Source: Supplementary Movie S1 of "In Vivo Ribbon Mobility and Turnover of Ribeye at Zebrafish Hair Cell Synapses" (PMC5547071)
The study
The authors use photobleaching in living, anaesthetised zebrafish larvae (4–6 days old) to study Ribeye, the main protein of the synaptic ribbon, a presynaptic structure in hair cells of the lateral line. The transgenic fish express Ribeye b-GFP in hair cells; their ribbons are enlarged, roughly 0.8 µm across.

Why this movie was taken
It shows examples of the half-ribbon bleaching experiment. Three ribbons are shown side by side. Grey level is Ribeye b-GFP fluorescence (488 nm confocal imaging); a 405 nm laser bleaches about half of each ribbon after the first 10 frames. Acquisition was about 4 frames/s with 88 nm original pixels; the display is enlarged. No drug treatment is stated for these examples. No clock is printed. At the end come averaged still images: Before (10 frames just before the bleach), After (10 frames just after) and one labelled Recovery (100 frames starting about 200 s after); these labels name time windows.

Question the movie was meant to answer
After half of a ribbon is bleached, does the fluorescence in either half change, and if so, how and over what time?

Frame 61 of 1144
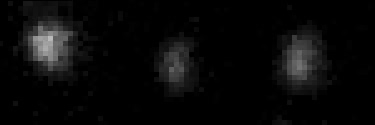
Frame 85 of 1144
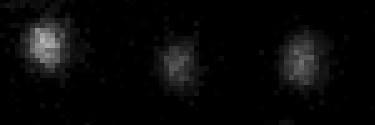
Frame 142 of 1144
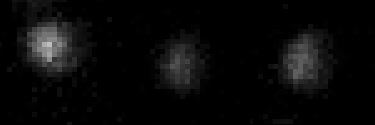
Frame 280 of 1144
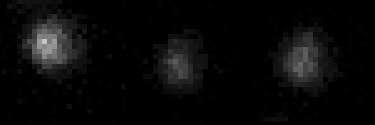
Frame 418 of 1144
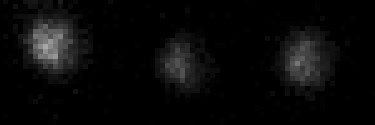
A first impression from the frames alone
Slow Ribeye exchange inside an assembled ribbon: bleached half gains as the spared half loses. Seen: in each ribbon the bleached half rises (about 11, 7 and 10% of start to 32, 20 and 29%) while the spared half falls (about 70, 48 and 71% to 54, 36 and 51%), and the upright remnant becomes nearly round within the original footprint. Inference: Ribeye subunits unbind and rebind within the scaffold over about a minute, so the ribbon behaves as a slowly mixing assembly, neither a fixed lattice nor a freely mixing droplet. The synapse could renew its scaffold without dismantling it. Rigid drift or tilt toward the bleached side would mimic the pairing in one ribbon but is unlikely in three.

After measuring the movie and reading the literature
Ribbon protein slowly remixes after half-bleaching
After a laser darkens half of a hair-cell synaptic ribbon, the glow in all three filmed ribbons spreads slowly and incompletely from the spared half into the dark half over one to two minutes or more, which is the published main result of this paper.

First, what cannot be tested. There is no fixed-ribbon control, independent marker, photoconversion or unshifted raw recording here, so the movie shows where fluorescence goes, not which molecules carry it.

A ribbon anchors vesicles at the hair cell's release site. If its main protein, Ribeye, formed a rigid lattice, a half-bleached ribbon should stay half dark. In 3 of 3 ribbons it does not. The bleached half rises (12 to 33, 8 to 21, 11 to 31% of start) while the spared half falls (63 to 53, 43 to 35, 65 to 50%), and the total is flat to slightly rising. The first reader's observation is confirmed.

The frames were aligned on the ribbon's own glow, then shifted as recovery proceeded; pixel-grid phase and a 7-8 px centroid move bear this out. This matters: sliding the early image 8 px reproduces the spared-half loss in ribbons 1 and 2 and most of it in ribbon 3. But sliding cannot widen an image. Width about the ribbon's own centre regains 61-79% of its loss, along the bleach axis only, in 3 of 3, and 68-83% on averaged images. Redistribution in the image is genuine; box percentages are inflated.

The interpretation is partly supported. Mixing is incomplete (box ratio about 0.5). 'About a minute' fits the width (58-81 s) better than the boxes (85-106 s), and ribbon 1's spared half has a different constant, 49 s. Unbinding and rebinding is untested.

The open rival is slow rolling of a half-bleached sphere, which would also round the image. I modelled it. The evidence divides. The late profile is less skewed than 64%-mobile diffusion predicts, nearer to rolling, in 3 of 3. Yet with the off-centre bleach edge that the early totals imply, rolling should usually lower the total by about 4-15%, and it does not fall appreciably in any ribbon. In-plane direction stays roughly fixed in two ribbons and turns about 23 degrees in one. I give within-ribbon movement 75% and rolling 18%. The model is idealised, so neither is settled.

None of the finding is new. The abstract, Results and Fig. 2b-f report the paired change, stable total, tau 41.6 s and 64% mobile fraction, and cite this movie; Supplementary Fig. S2 shows the same with isradipine. Fig. 1 and Fig. S1 concern whole ribbons. A 2025 eLife paper, opened in part, cites the result. The closing stills are stretched by different gains, so the one labelled Recovery looks too bright. I score it low.

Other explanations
1. Sliding or the recovery-dependent shift. Rejected as sole cause (about 2%): it cannot widen the image, and width recovers in 3 of 3. It does inflate box values. Undoing 8 px (over-corrected, so a lower bound) still leaves bleached gains 0.068 to 0.187, 0.040 to 0.097, 0.057 to 0.150 and spared falls 0.663 to 0.574, 0.496 to 0.403, 0.690 to 0.553.
2. Slow out-of-plane rolling of a half-bleached sphere. About 18% as main cause; possible as contributor. For: in my model a 60-70 degree roll gives the measured width recovery and a lower skew than 64%-mobile diffusion, 3 of 3. Against: the early totals (0.25-0.39) put the bleach edge off-centre, where rolling should lower the total by about 4-15% for most such cases, yet totals are flat or rise in 3 of 3; a refocus or photorecovery rise could hide this. All three would also have to roll the same way. In-plane skew direction stays within about 20 degrees in 2 of 3 and turns about 23 degrees in ribbon 2. The paper's text has no match for 'rotat', 'tilt' or 'tumbl'.
3. Refilling from cytoplasm: about 2%. Whole-ribbon recovery takes hours (Fig. 1e), and it would not dim the spared half.
4. GFP photorecovery: about 2% as main cause; it may contribute to the small rise in total.
5. Focus blur: about 1%; it should widen both axes, and only the bleach axis widens in 3 of 3.

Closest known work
PMC5547071 (source, opened; text, figures and supplement read): same result with more ribbons. It differs by proposing simple diffusion and not unbinding and rebinding, and by a faster mean tau.
PMC12286606 (opened at matching passages only): eLife 2025, cites Graydon 2017 for high Ribeye mobility within ribbons and likens ribbons to condensates; adds precursor fusion.
PMC10998851, PMC11042220 (seen in search a check, not opened): live imaging of whole ribbons.
Left as new: nothing in the finding itself. Only my untested caution about rolling and registration remains, and I did not search the literature for it specifically.

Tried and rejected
Shift-only fit: rejected. Exponential fits to skewness and to ribbon 1's width/height ratio: unusable. Ribbon 1's short axis turns about 77 degrees, but toward its pre-bleach oval (short axis -67 degrees), so read as return of intrinsic shape; this is a reading, not proof against rotation. Per-frame skew may be biased by clipping, so repeated on averaged images, where it depends on mask size (0.07-0.18 late). Mixing/rolling models: idealised sphere and assumed optics; part of the printout was cut off. My earlier draft called rolling 8%; the model does not justify so low a value. Closing stills: not comparable, gains differ. No repeated frames in the decoded live section.

